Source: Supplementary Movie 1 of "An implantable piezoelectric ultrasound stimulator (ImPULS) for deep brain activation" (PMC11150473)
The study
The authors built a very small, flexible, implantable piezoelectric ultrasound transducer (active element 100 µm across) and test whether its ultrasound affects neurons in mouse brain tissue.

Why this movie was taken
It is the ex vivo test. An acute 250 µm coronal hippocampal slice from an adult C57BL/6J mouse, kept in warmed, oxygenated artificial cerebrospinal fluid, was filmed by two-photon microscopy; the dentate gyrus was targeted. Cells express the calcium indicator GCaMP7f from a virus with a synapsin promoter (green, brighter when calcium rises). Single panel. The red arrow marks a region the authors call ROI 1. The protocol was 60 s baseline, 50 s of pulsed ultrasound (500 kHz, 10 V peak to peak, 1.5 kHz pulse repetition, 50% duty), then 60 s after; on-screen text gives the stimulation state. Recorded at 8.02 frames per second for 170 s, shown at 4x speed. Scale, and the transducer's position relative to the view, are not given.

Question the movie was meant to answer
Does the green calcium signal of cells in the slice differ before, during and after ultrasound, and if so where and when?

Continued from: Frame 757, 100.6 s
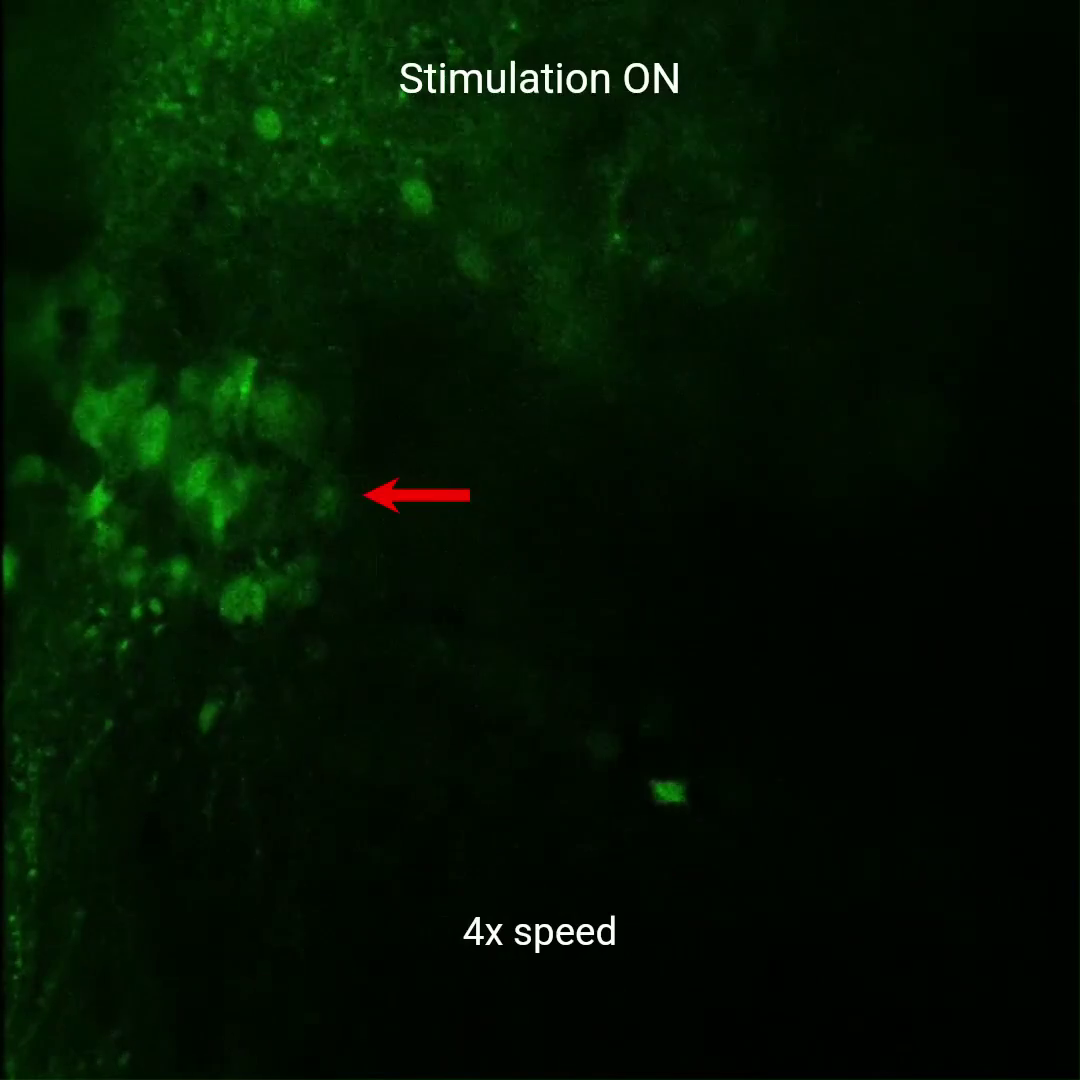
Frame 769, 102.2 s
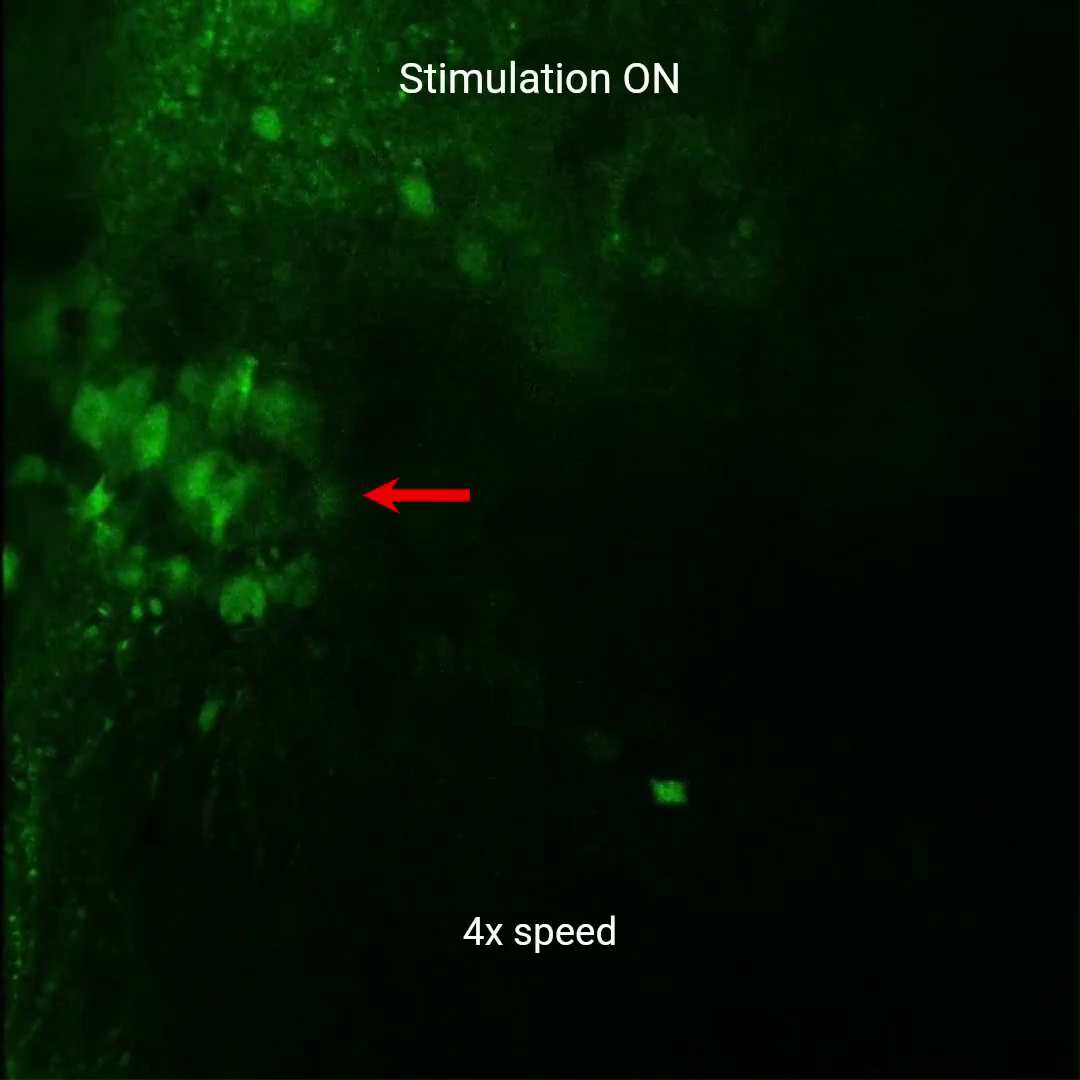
The slice shows no new calcium transient about 42 s into ultrasound. The arrow-tip cell keeps its plateau at about 60% above rest; its look softens by 102.2 s, but its mean signal is unchanged over these 1.6 s. Whatever sustains it, whether a lasting conductance, continued firing or a cell now in focus, has not measurably altered.

The faint soma below the scattered neurons looks rounder, and it is indeed about 10% brighter than in baseline. It reached that level gradually over the pulsing period. This may be a weak, slow calcium rise, but it is small enough for tissue creep to explain. The upper rim of the central clustered soma is close to levelling off after its long climb to roughly twice its starting brightness. Most other cells do not build up calcium, so continued pulsing has no general effect that can be seen, although single spikes could pass unseen.

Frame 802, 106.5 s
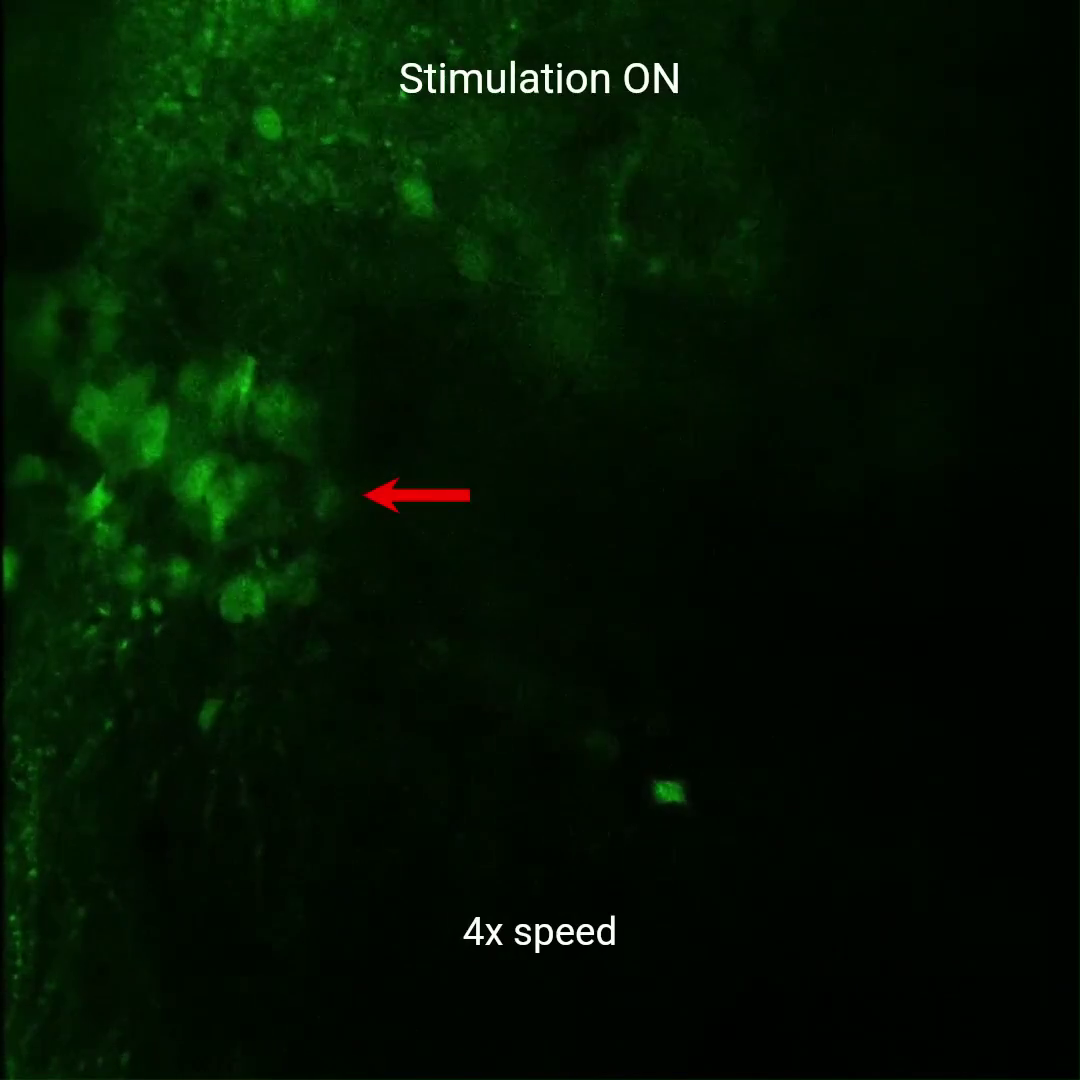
The arrow-tip cell still holds most of its calcium plateau about 46 s into ultrasound, sagging slightly from about 60% to a little over 50% above rest. Its body is a little more compact at 103.6, 105.1 and 106.5 s and more diffuse in between, but no second transient starts.

The plateau has now lasted at least 10 s, from 96.2 s. GCaMP7f would clear a single calcium load several times over in that span, so indicator lag from the 83.4 s peak cannot account for it. Calcium may have settled at a raised level, where a lasting conductance or continued firing nearly matches removal by membrane pumps and exchangers. The slight sag begins while pulses continue, so it is not caused by their ending.

The central clustered soma's upper rim has reached its own plateau. The remaining clustered cells blur and sharpen without brightening together, and the scattered somata show no transient, so neighbours give no convincing sign of recruitment. Whether the arrow-tip plateau depends on ultrasound cannot be judged while the pulses continue.

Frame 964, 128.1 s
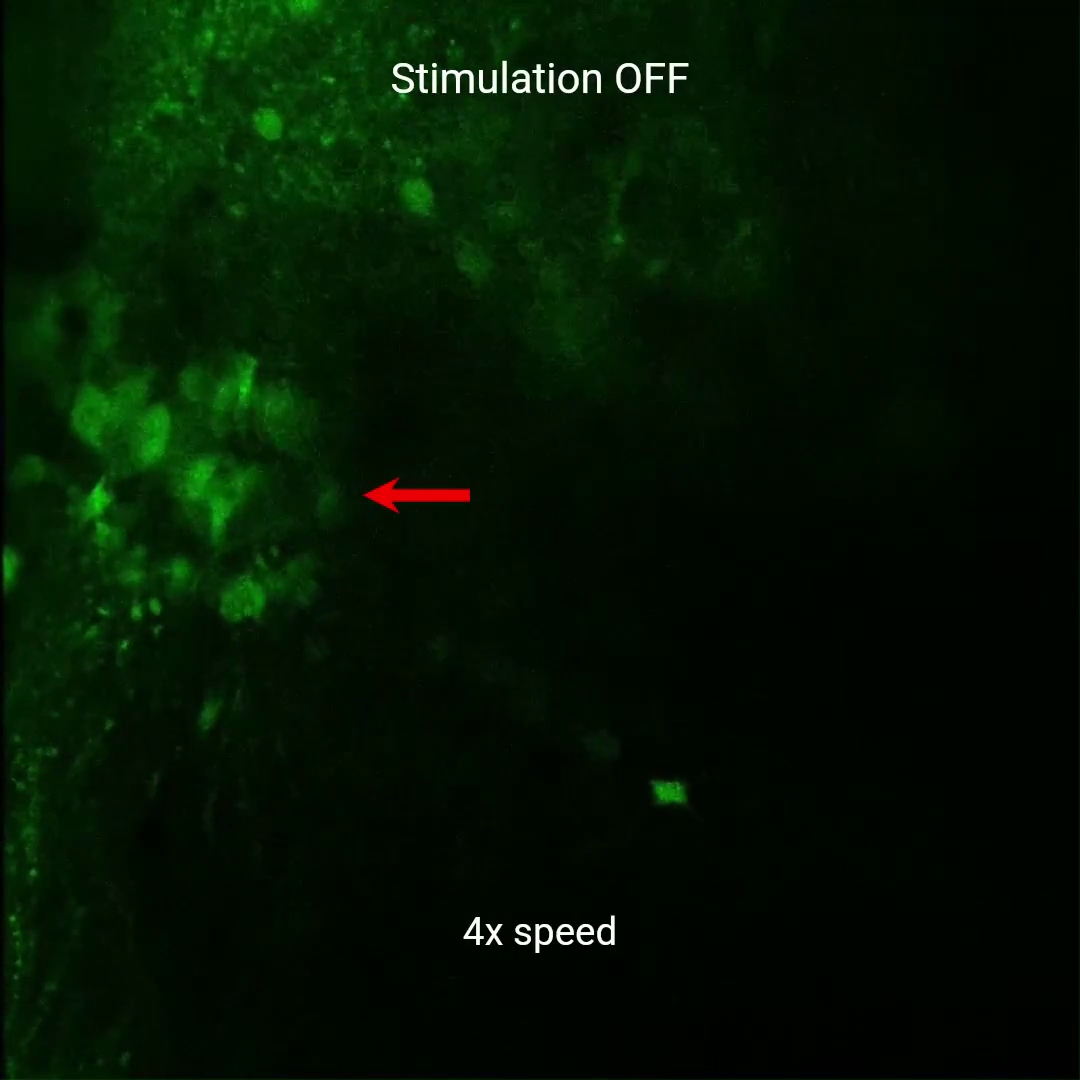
The arrow-tip cell does not drop when ultrasound stops; instead its calcium signal drains away slowly. The pulses end at about 110 s with no step in the cell, which then falls from about 55% to 40% above rest by 128.1 s. The decline is steeper than during the plateau, although a slight sag had begun before the switch-off, so the two cannot be cleanly linked.

Had pulses alone been holding calcium up through mechanically gated channels, GCaMP7f should have reported the loss within seconds. A fall this slow points to entry that outlasts the stimulus and wanes, or to slow removal, perhaps from mitochondria or a strained cell. A soma leaving focus could also fade, but it should blur, and this one stays about as compact.

The central clustered soma's rim stays raised, with no response to switch-off, which fits a changed focal level better than a stimulus-locked calcium signal. The isolated bright cell continues the same ramp it showed in baseline, about 5% here. No rebound burst or spreading after-discharge follows the pulses.

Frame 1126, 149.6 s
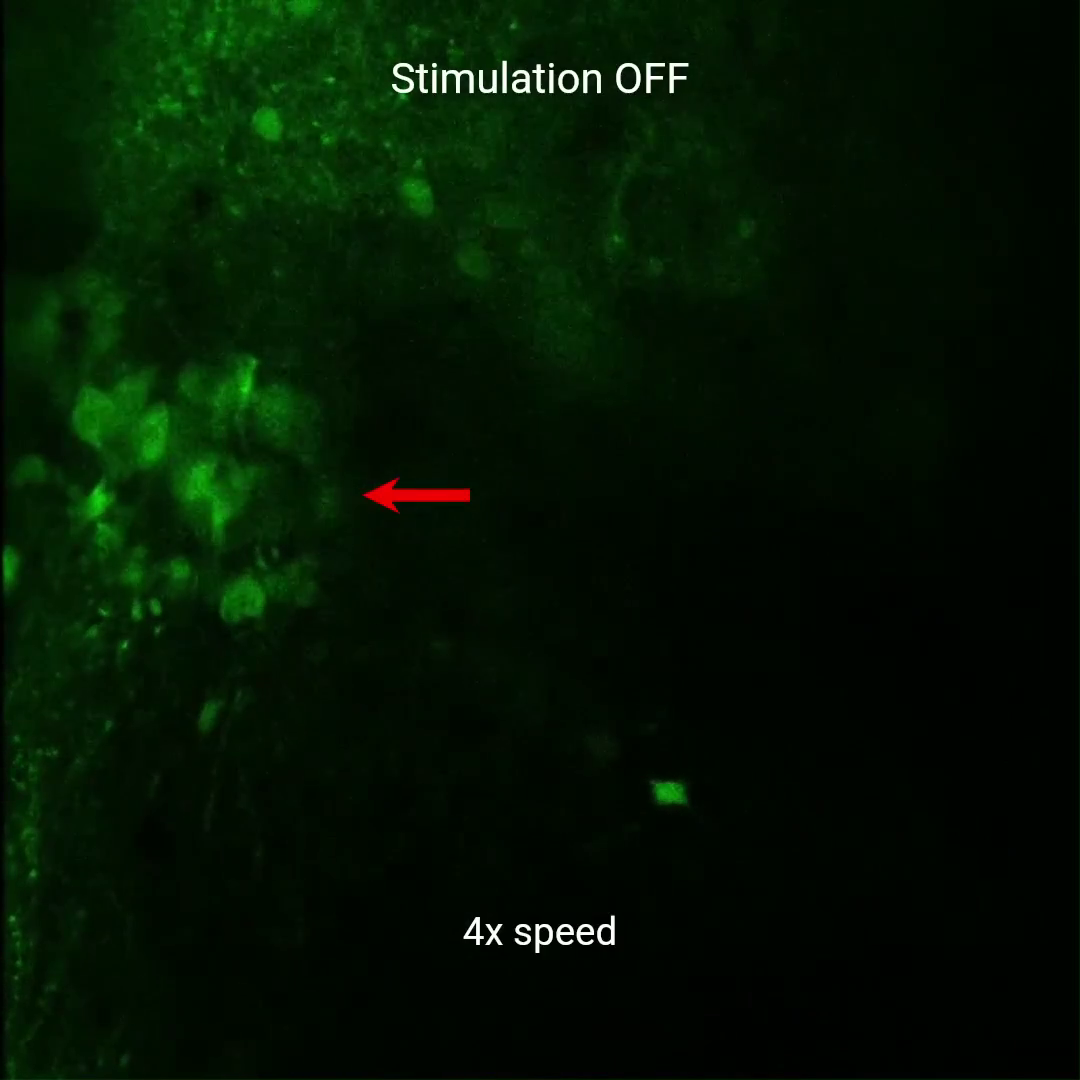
The arrow-tip cell continues to lose calcium signal slowly, from about 40% to just over 30% above rest by 149.6 s, about 40 s after ultrasound. Sample-to-sample flicker makes it look firmer at some moments, such as 142.5 s, but the downward trend across the interval is clear.

A fade this slow cannot be GCaMP7f clearance, which takes well under a few seconds. Calcium entry is probably waning gradually, as a small conductance closes or firing tapers, or calcium is leaving internal buffers such as mitochondria. A cell slipping out of focus would look similar, although the neighbouring somata keep their outlines and move only very slightly.

The isolated bright cell goes on brightening steadily, about 5% more, with no change of pace after the pulses, and the central soma's rim stays near its raised level. The visible population shows no delayed burst and no general calcium overload of the kind expected from widespread membrane injury, though subtle damage could go unseen.

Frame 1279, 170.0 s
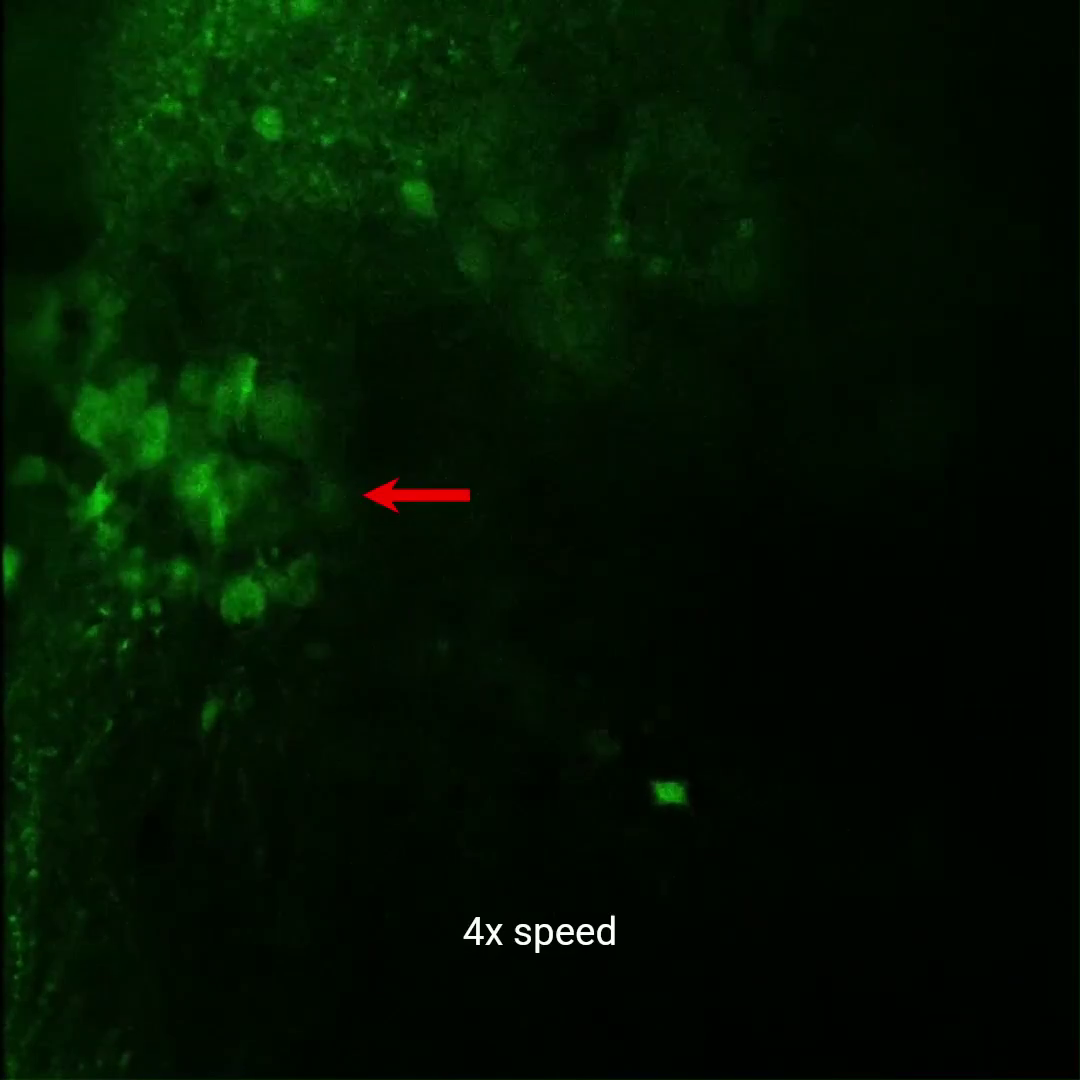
The slice ends the recording without any network discharge, about 60 s after ultrasound, and the arrow-tip cell is still recovering. It fades from about 30% to just over 20% above its resting brightness by 170.0 s, having lost half its peak rise by about 124 s, so it is returning toward its dark baseline without reaching it. Slow calcium removal or a waning conductance would fit, as would a gradual change of focus.

The isolated bright cell finishes about 40% brighter than it started, on a ramp that began in baseline and ignored the pulses. The rim of the central clustered soma also stays raised. These trends probably reflect tissue creep or stimulus-independent calcium change. The scattered somata stay within about 10% of their starting level.

Across the movie, the best candidate response is one local rise at the arrow tip, starting about 16 s into pulsing, peaking at 83.4 s and decaying over more than a minute. Its delay suggests an indirect or coincidental cause rather than direct gating at onset, and one trial without a sham cannot exclude spontaneous activity or tissue movement.

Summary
Dentate neurons hold calcium low by balancing entry through channels with removal by pumps and exchangers, and strong inhibition keeps granule cells firing sparsely. GCaMP7f brightens when bursts or other calcium entry outpace removal. Through the 60 s baseline, no cell shows a transient, although a few bright cells change slowly. Ultrasound starts at about 60 s without an immediate response. About 16 s later a dim cell at the arrow tip begins to brighten: it is a haze at 79.0 s, a small body by 82.2 s and peaks at 83.4 s at nearly twice its resting brightness. It loses about a third of the rise by 91 s, holds a plateau about 60% above rest to about 105 s, and then fades slowly through the switch-off at 110 s, to just over 20% above rest at 170.0 s. Most neighbours show no matching transient, so activity does not visibly spread. The delay is far longer than the 0.2 s reported for ultrasound-evoked calcium in cultured neurons [PMC8789820], so a direct effect at onset is unlikely; indirect recruitment, spontaneous activity or tissue movement could explain it.

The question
The movie answers this partly. The signal clearly differs at the arrow tip (ROI 1): flat at 0-75 s, rising from about 76 s, highest at 83.4 s, about 60% above rest at 96.2-102.2 s, about 40% at 128.1 s and just over 20% at 170.0 s. It is therefore higher during and after ultrasound than before, but it neither starts at onset nor drops at offset. Weaker candidates during pulsing are a patch of the cluster's far-edge soma, up about 15% at 82-90 s and back by about 100 s, and the faint soma below the scattered neurons, up gradually by about 10%. The upper rim of the central clustered soma doubles, mostly between 84 and 104 s, but its climb began near 40 s, before the pulses. The isolated bright cell ramps up about 40% across the whole recording regardless of ultrasound. With one trial and no sham, the movie does not show that ultrasound caused any of these changes.

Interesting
First, the arrow-tip cell takes about 7 s to rise and about 40 s to fall by half, much slower than GCaMP7f. That is unlike a short burst of spikes and suggests lasting entry or slow calcium removal, possibly in a strained cell. I am confident of the time course, but not its cause. Repeated trials with sham pulses, patch recording, and blockers of sodium channels, GABA-A receptors or mechanosensitive channels would separate these.

Second, focus remains a rival. The tissue creeps sideways slightly and smoothly throughout, and the cell first appears as a broad haze that tightens, as a soma entering focus would. Against this, neighbours neither jump nor change sharpness at that moment, and the cell fades without blurring. Calcium is the better reading, with moderate confidence. A calcium-insensitive structural marker and volumetric imaging would test it.

Third, the central clustered soma changes from a notched shape to a ring around a darker centre, while its brightest part dims by about 15%, mostly before the pulses. Slow creep through focus probably explains this, although cytoplasmic calcium around an indicator-free nucleus is possible. Several other clustered cells look evenly filled and never show transients; they may be overexpressing indicator or calcium-loaded from slicing. This is a guess. A nuclear stain, a viability dye and a potassium challenge would check it.

